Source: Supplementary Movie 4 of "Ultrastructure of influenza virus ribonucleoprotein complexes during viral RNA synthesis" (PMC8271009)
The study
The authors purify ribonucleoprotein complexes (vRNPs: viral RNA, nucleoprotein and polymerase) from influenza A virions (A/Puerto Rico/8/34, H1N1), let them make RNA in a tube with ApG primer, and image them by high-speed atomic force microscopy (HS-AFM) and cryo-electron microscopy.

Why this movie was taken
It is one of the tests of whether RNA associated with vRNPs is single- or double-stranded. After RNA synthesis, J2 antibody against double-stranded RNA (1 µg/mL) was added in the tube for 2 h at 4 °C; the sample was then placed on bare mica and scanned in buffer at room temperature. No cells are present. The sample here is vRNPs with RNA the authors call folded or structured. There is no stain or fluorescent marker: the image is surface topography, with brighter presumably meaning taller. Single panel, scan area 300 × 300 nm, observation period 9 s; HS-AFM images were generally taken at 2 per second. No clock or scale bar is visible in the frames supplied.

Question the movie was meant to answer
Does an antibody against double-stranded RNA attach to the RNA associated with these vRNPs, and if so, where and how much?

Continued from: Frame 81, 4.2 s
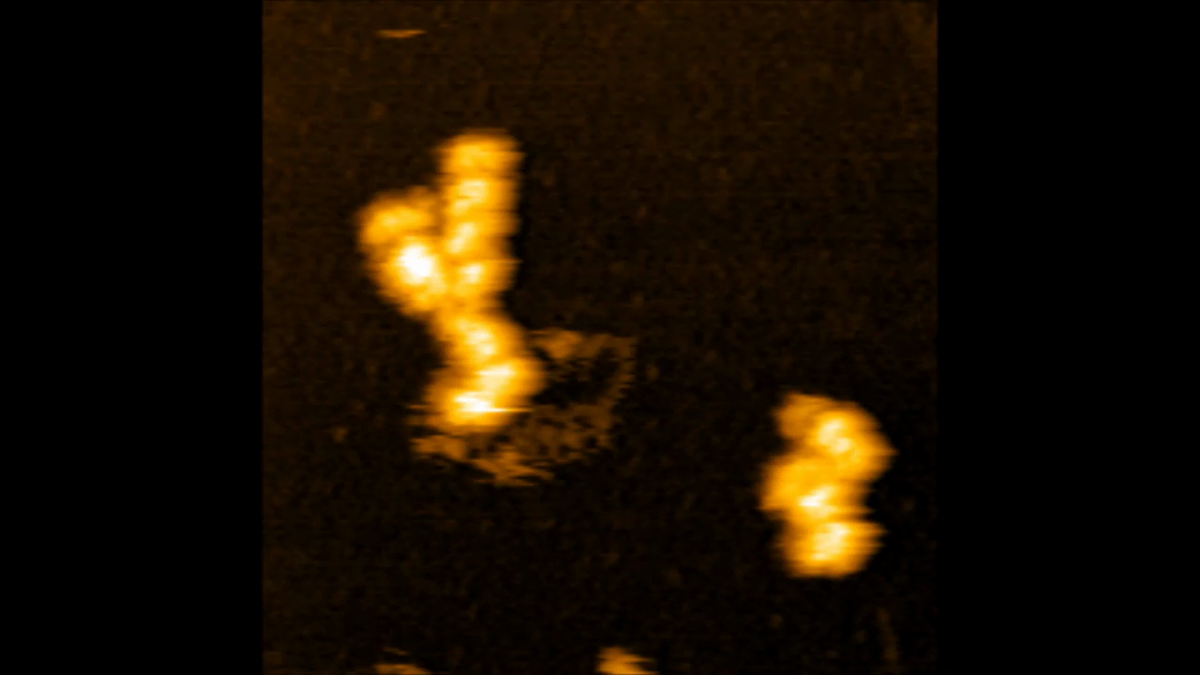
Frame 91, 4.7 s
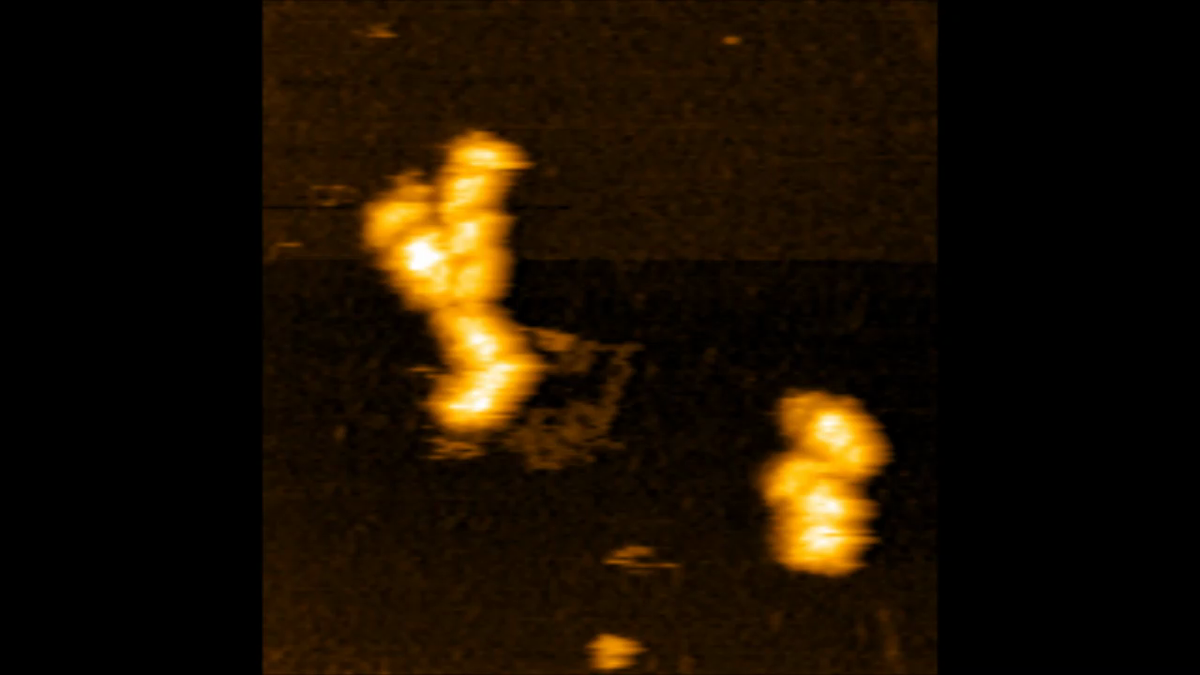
The RNA-like network breaks into two visible pieces beneath the longer vRNP. Its streaked bridge disappears, leaving a ragged fringe about 23 nm wide under the lower tip and, some 10–15 nm away, a mesh still tied to the loop. A thin strand may have lifted off the mica rather than been cut, but the fringe and mesh could also be separate RNA segments. The far side firms into a continuous strand. The patch at the upper attachment persists in the same place but spreads inward; a flexible fold explains the changing outline, though one bound J2 is not excluded.

The shorter vRNP moves its lower lobe about 4 nm back beneath the middle one, so the notch between them closes and they form an upright rod. This is close to the shape at 3.2 s and opposite to the slanting rod of 1.6 s, so the joint allows more than one arrangement. The longer vRNP's upper tip hooks outward again.

The edge particle, about 25 nm wide, is now fully in view and stands taller than anything in the network. It has been near there for three scans, so it is probably adsorbed protein or J2 resting on mica, not on RNA. Other particles leave only brief streaks.

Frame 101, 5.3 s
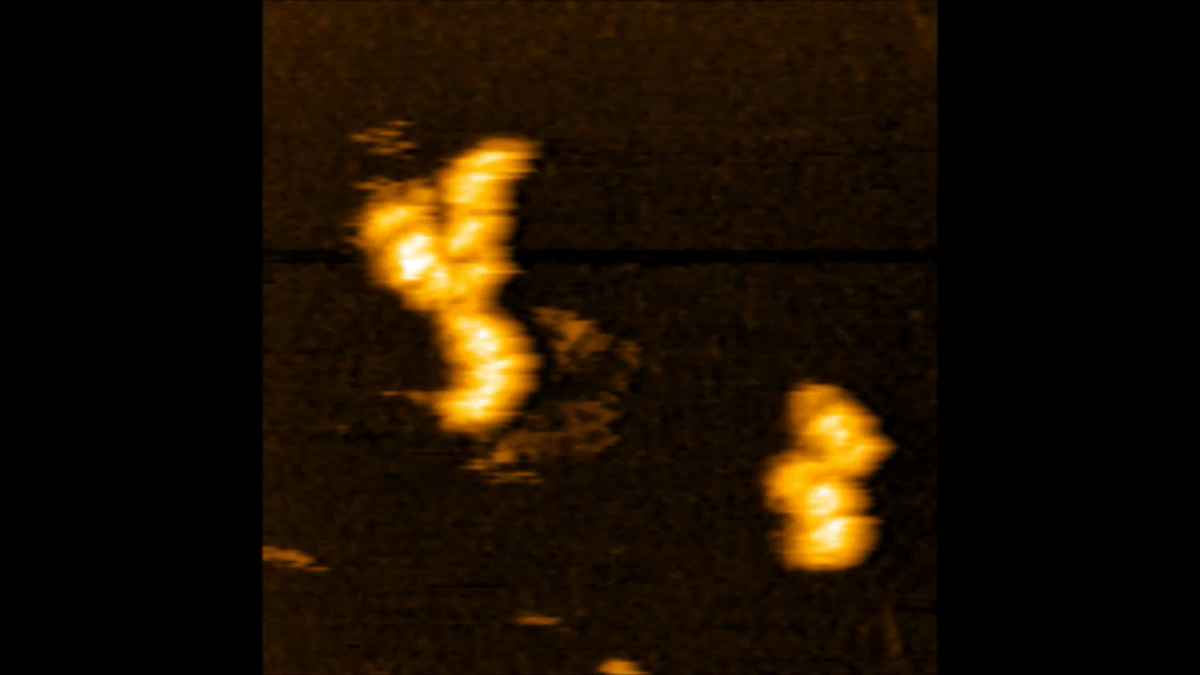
The RNA-like network rejoins the fringe beneath the longer vRNP's lower tip, forming a continuous oblique strip where there was a 10-15 nm gap. So last scan's break was probably a strand briefly lifting off the mica, not a cut, although two separate segments drifting into contact would look similar. Elsewhere the network loosens: its far side fades to faint patches, and the upper patch now stands roughly 10 nm clear of the arm. That attachment may have released, or its link may be too mobile or low to image.

The longer vRNP's lower arm relaxes from an angular elbow into a smooth arc while its ridges persist. Low material fringes the tall lobe's outer end, probably loose RNA or passing protein. The shorter vRNP reopens the notch above its lower lobe, completing another reversible rocking movement.

The edge particle moves about 12 nm toward the boundary while the shorter vRNP barely shifts, so it is less firmly adsorbed than I suggested. It could be J2 or other protein, but it is not bound to visible RNA.

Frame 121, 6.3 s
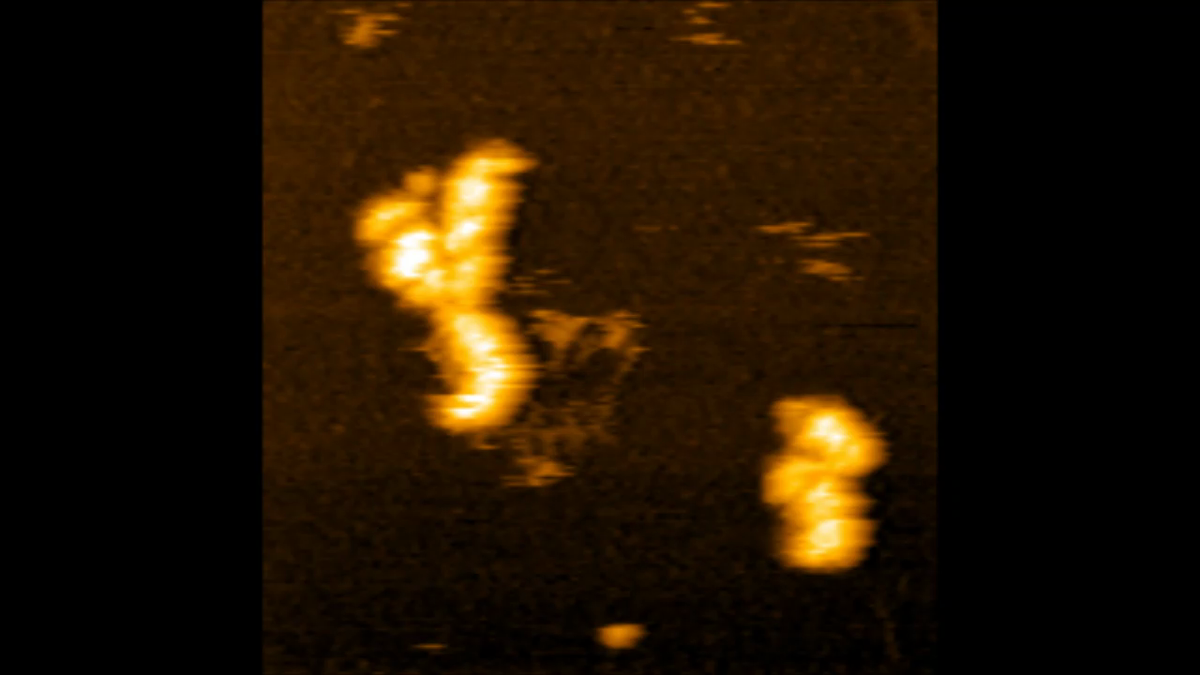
The network near the longer vRNP's lower arm keeps refolding around the same sites, as flexible, loosely adsorbed RNA would. Its upper patch spreads into a band, then splits into two clumps with thin strands hanging from them. The gap to the arm narrows from about 10 nm to a few, so the release I suggested now looks less likely than a poorly imaged link. The lower mesh blurs, and its fringe becomes a ragged patch roughly 20 nm farther out from the vRNP's tip.

A compact knob, about 15 nm wide, now stands out on the tall lobe's outer end, where a fringe first became a shoulder. Its persistence makes passing protein less likely, but a nucleoprotein or RNA fold fits as well as J2.

The longer vRNP bends at its elbow and relaxes into an arc again; the shorter one narrows its lower notch, repeating its rocking. The edge particle returns about 14 nm into view after jumping mid-scan, suggesting weak adsorption, perhaps unbound J2.

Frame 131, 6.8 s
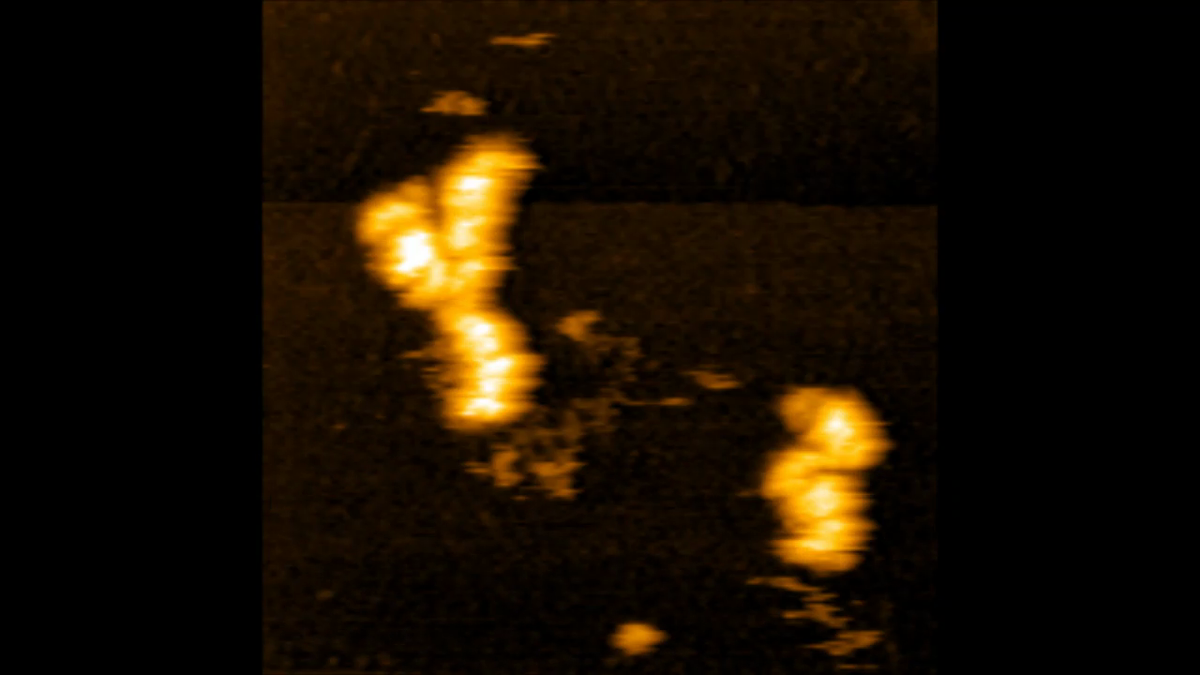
The RNA-like network regroups into separate clumps rather than keeping the shape of a bound antibody. Of the two upper clumps, the outer one is no longer seen; the inner one remains, about 18 nm wide, and now stands 15–20 nm clear of the longer vRNP's arm. The far side becomes faint and ragged, and the lower mesh gathers into two clumps beneath the vRNP's tip. Release from the arm is possible again, but a thin, mobile link could escape detection. A streak of about 30 nm leaves the mesh, from a loose strand or a passing particle.

The knob on the tall lobe flattens into a shoulder, weakening the case for J2, although a baseline step just below it makes its height uncertain.

The longer vRNP's lower arm straightens with its ridges intact; the shorter one deepens its upper notch, again flexing without falling apart. A stepped, roughly 60 nm trail beyond its lower end suggests a wandering particle, perhaps unbound J2. The edge particle shifts only about 8 nm sideways, so it remains weakly adsorbed to mica.

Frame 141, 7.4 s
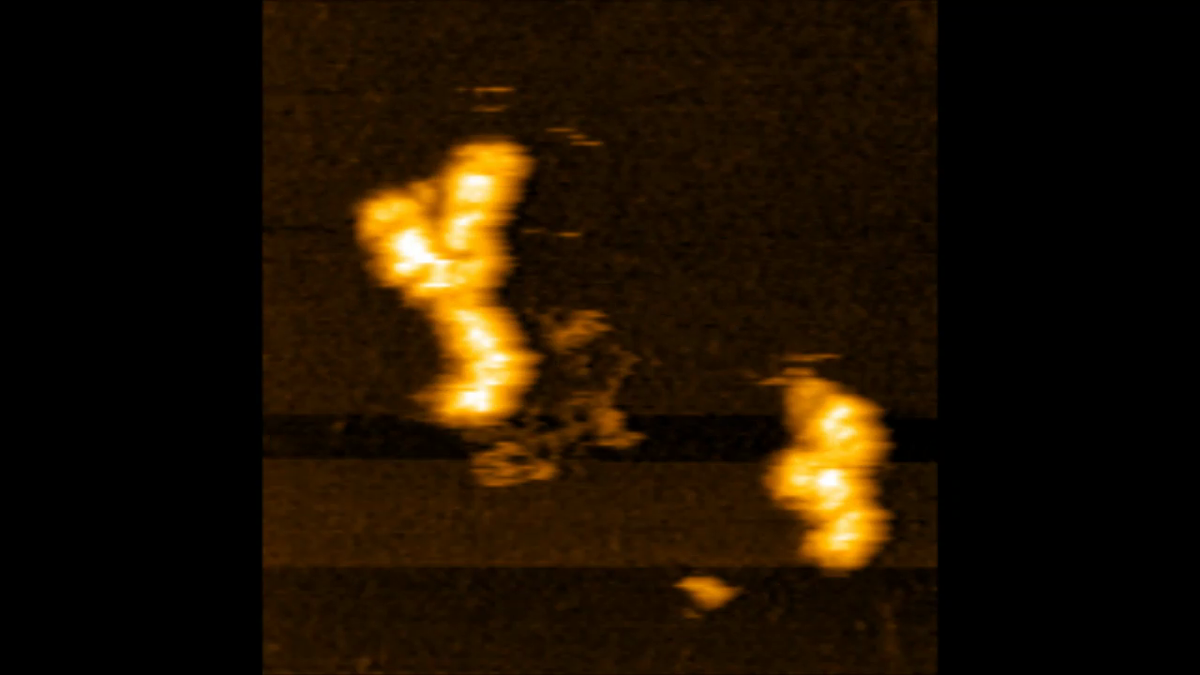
The shorter vRNP bends at its flexible joint again. Its lower lobe swings outward by about 9 nm and the middle lobe follows by about 4 nm, so they move some 5 nm out of line and the notch between them reopens, undoing the upright rod of 6.8 s. Its low upper shoulder tapers outward with streaks at the tip, probably loose RNA or a passing protein. The longer vRNP flexes as well, its lower arm curving back into an arc with the ridges intact.

The RNA-like network regroups without leaving. Its upper clump spreads to within a few nanometres of the arm, with faint material between, again favouring a poorly imaged link over release. The far side regains a thin strand ending in a new clump about 20 nm wide, while the two lower clumps merge into an open mesh. Baseline steps here make heights unreliable.

The weakly adsorbed particle, if the same one, has jumped nearly 40 nm to about 30 nm from the shorter vRNP, without touching it. Another diffusing particle could have taken its place. J2 attachment remains unproven.

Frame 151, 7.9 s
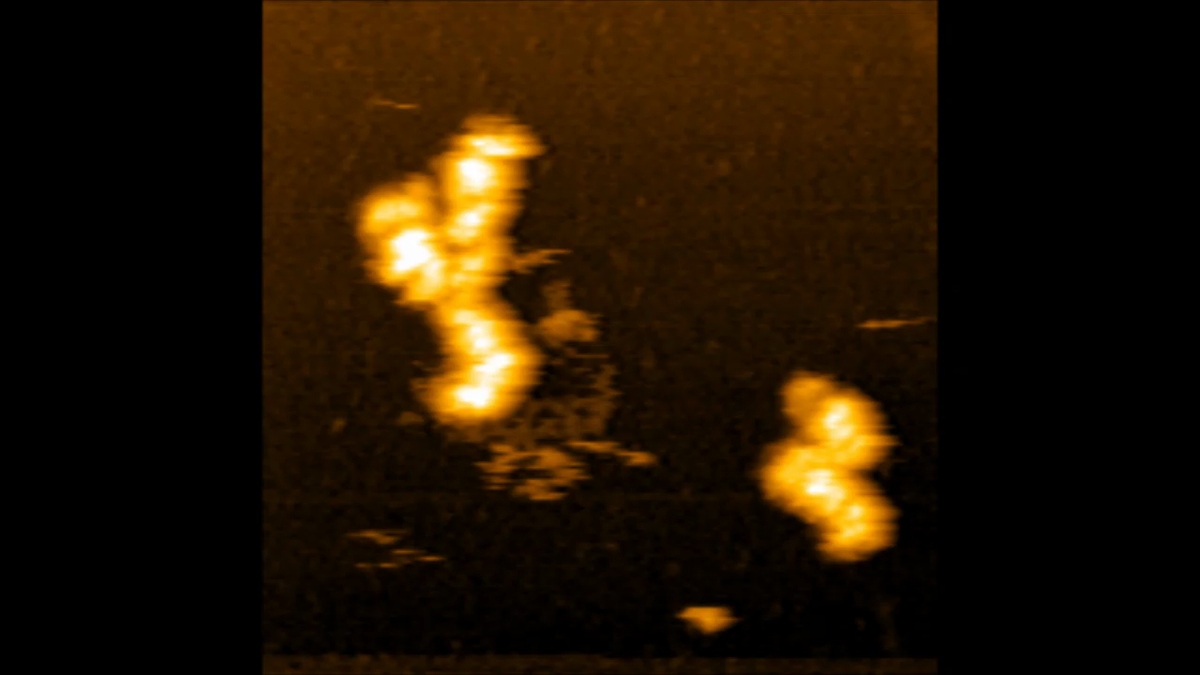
The longer vRNP extends its upper arm: the tip reaches about 11 nm farther and hooks outward, while the tall lobe beside it and the lower arm barely shift, so drift alone is unlikely. Ridges remain, but more openly spaced, roughly 20 nm apart below the tip. The end turns of the nucleoprotein helix may be loosening, or a folded end may be flipping out, perhaps nudged by the tip.

A ragged strand about 20 nm long now projects from this vRNP's waist, probably loose RNA or a passing particle. The upper clump stays close to the arm and puts out a short stalk. The new 20 nm clump on the far side dissolves into faint mesh, so it fails the persistence test for J2, and the lower mesh becomes a streaked patch.

The shorter vRNP continues the swing of the last scan rather than reversing it. Its lower lobe moves about 4 nm farther outward as the middle one shifts about as much the other way, so they join in a slanting rod like that of 1.6 s, with the lower lobe now farther out than at any earlier time. That return supports a joint with a second, slanting arrangement. The mica-bound particle moves only about 12 nm, away from both vRNPs, with no sign of binding.

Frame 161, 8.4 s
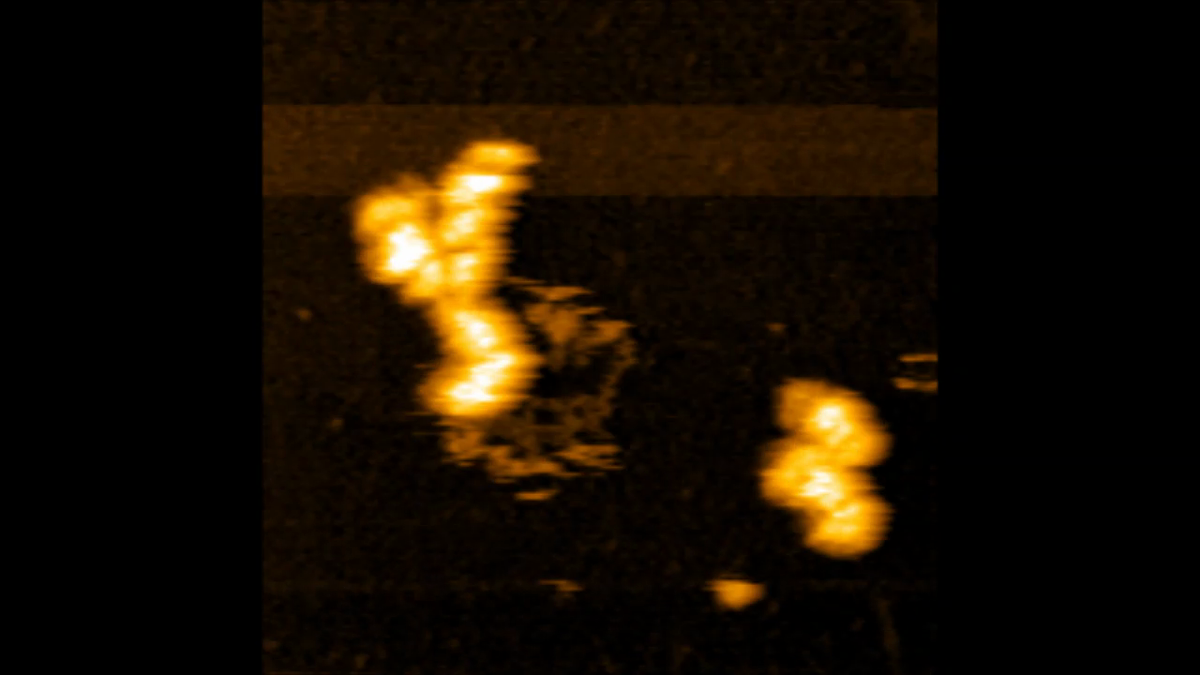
The longer vRNP draws its upper tip back about 11 nm, reversing the extension of the last scan. Four ridges remain in the upper arm, averaging about 16 nm apart, so the earlier stretch was probably elastic flexing of the nucleoprotein helix rather than loosening of its end turns. The baseline step here affects height more than tip position.

The RNA-like network re-forms its loop. Its upper clump spreads into a ragged band almost 50 nm wide, with a thin streak reaching the vRNP's waist. The far side becomes a continuous strand again, and the streaked patch below opens into a mesh that joins the vRNP's lower tip. This favours mobile RNA that stayed tethered over release. The upper clump's highest point keeps its place, but so large a change of outline is easier to explain by an RNA fold than by a compact J2 particle alone.

The shorter vRNP stays in its slanting shape, its lower lobe drawing back only about 4 nm toward the middle one. The mica-bound particle moves about 17 nm back toward it, still clear of visible RNA, as weakly adsorbed protein or J2 might.

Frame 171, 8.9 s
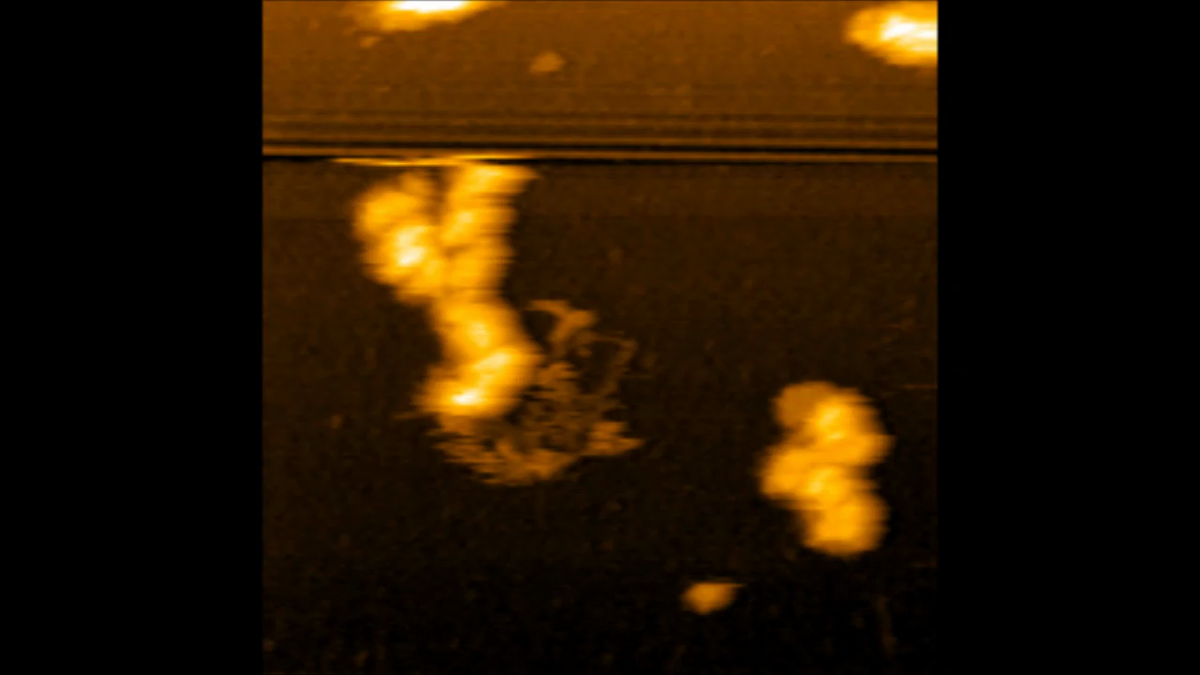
The RNA-like network folds inward and refills the loop it had just reopened. Its upper band collapses within one scan into a hooked strand ending in a small clump, a few nanometres from the longer vRNP's waist. Ragged strands now span the opening up to the lower arm, while a thin, curved far side persists. Mobile RNA regrouping on the mica fits best, although some of it could be protein.

The ridged lower arm barely changes, and the upper tip cannot be judged because the scan jumps to another area there. The tall bodies beyond that break are therefore not new arrivals. The shorter vRNP keeps its lobes, but its low upper shoulder rounds into a dome about 20 nm wide. Folded RNA, nucleoprotein or J2 could look like this.

The mica-bound particle moves about 12 nm away from the shorter vRNP. Across the movie, no J2 is identifiably bound to RNA. That argues against abundant long, accessible duplex here, but does not exclude short or masked duplexes.

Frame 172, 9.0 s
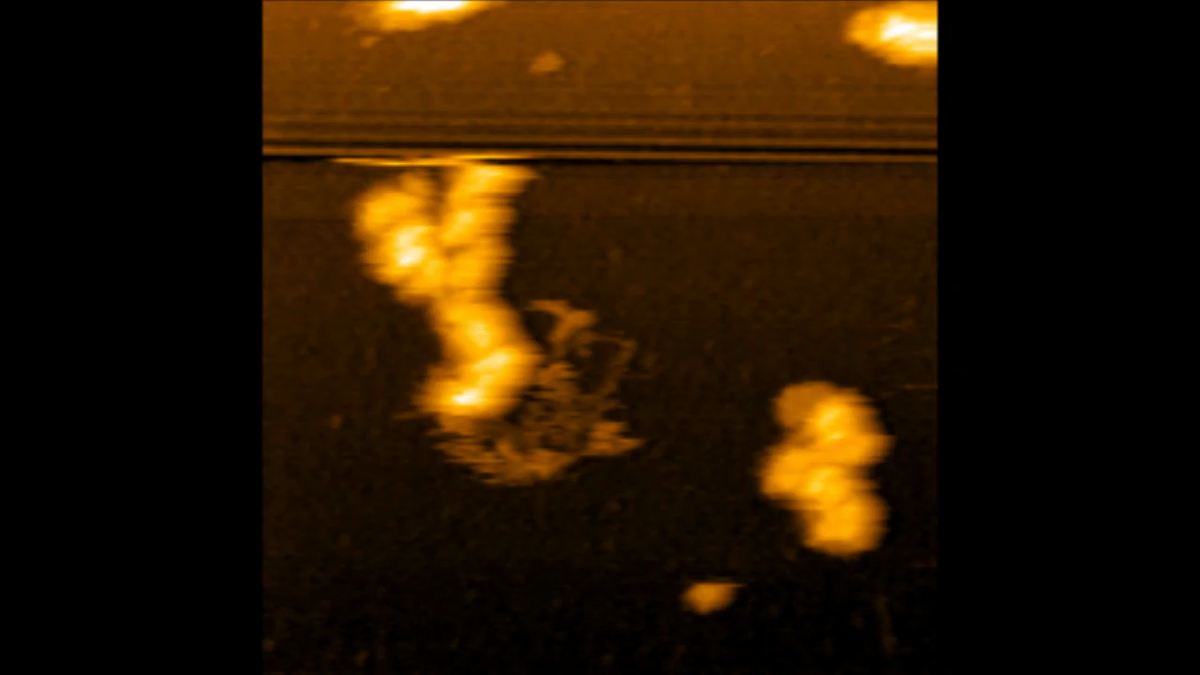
Neither vRNP, nor the RNA-like network, nor the mica-bound particle changes over this last 0.1 s. Even the ragged strands and the scan break recur exactly, so this is almost certainly the same scan shown again. It therefore cannot test whether the hooked strand beside the longer vRNP's waist, or the 20 nm dome on the shorter one, would have persisted as bound J2 should.

The movie thus ends with two nucleoprotein assemblies that flexed reversibly without falling apart, and a low network that regrouped from scan to scan while staying beside one of them, probably as flexible, folded RNA. In the study's companion movie of looped RNA with antibody against double-stranded RNA, raised clumps cover much of the loop and hold their positions for 9 s. Nothing like that coating is seen here, which argues against long, accessible duplex along most of this RNA. One raised spot near the longer vRNP's waist does recur throughout, with a changing outline; it is probably a fold, but one bound antibody there, or on the unidentified tall lobe, is not excluded.

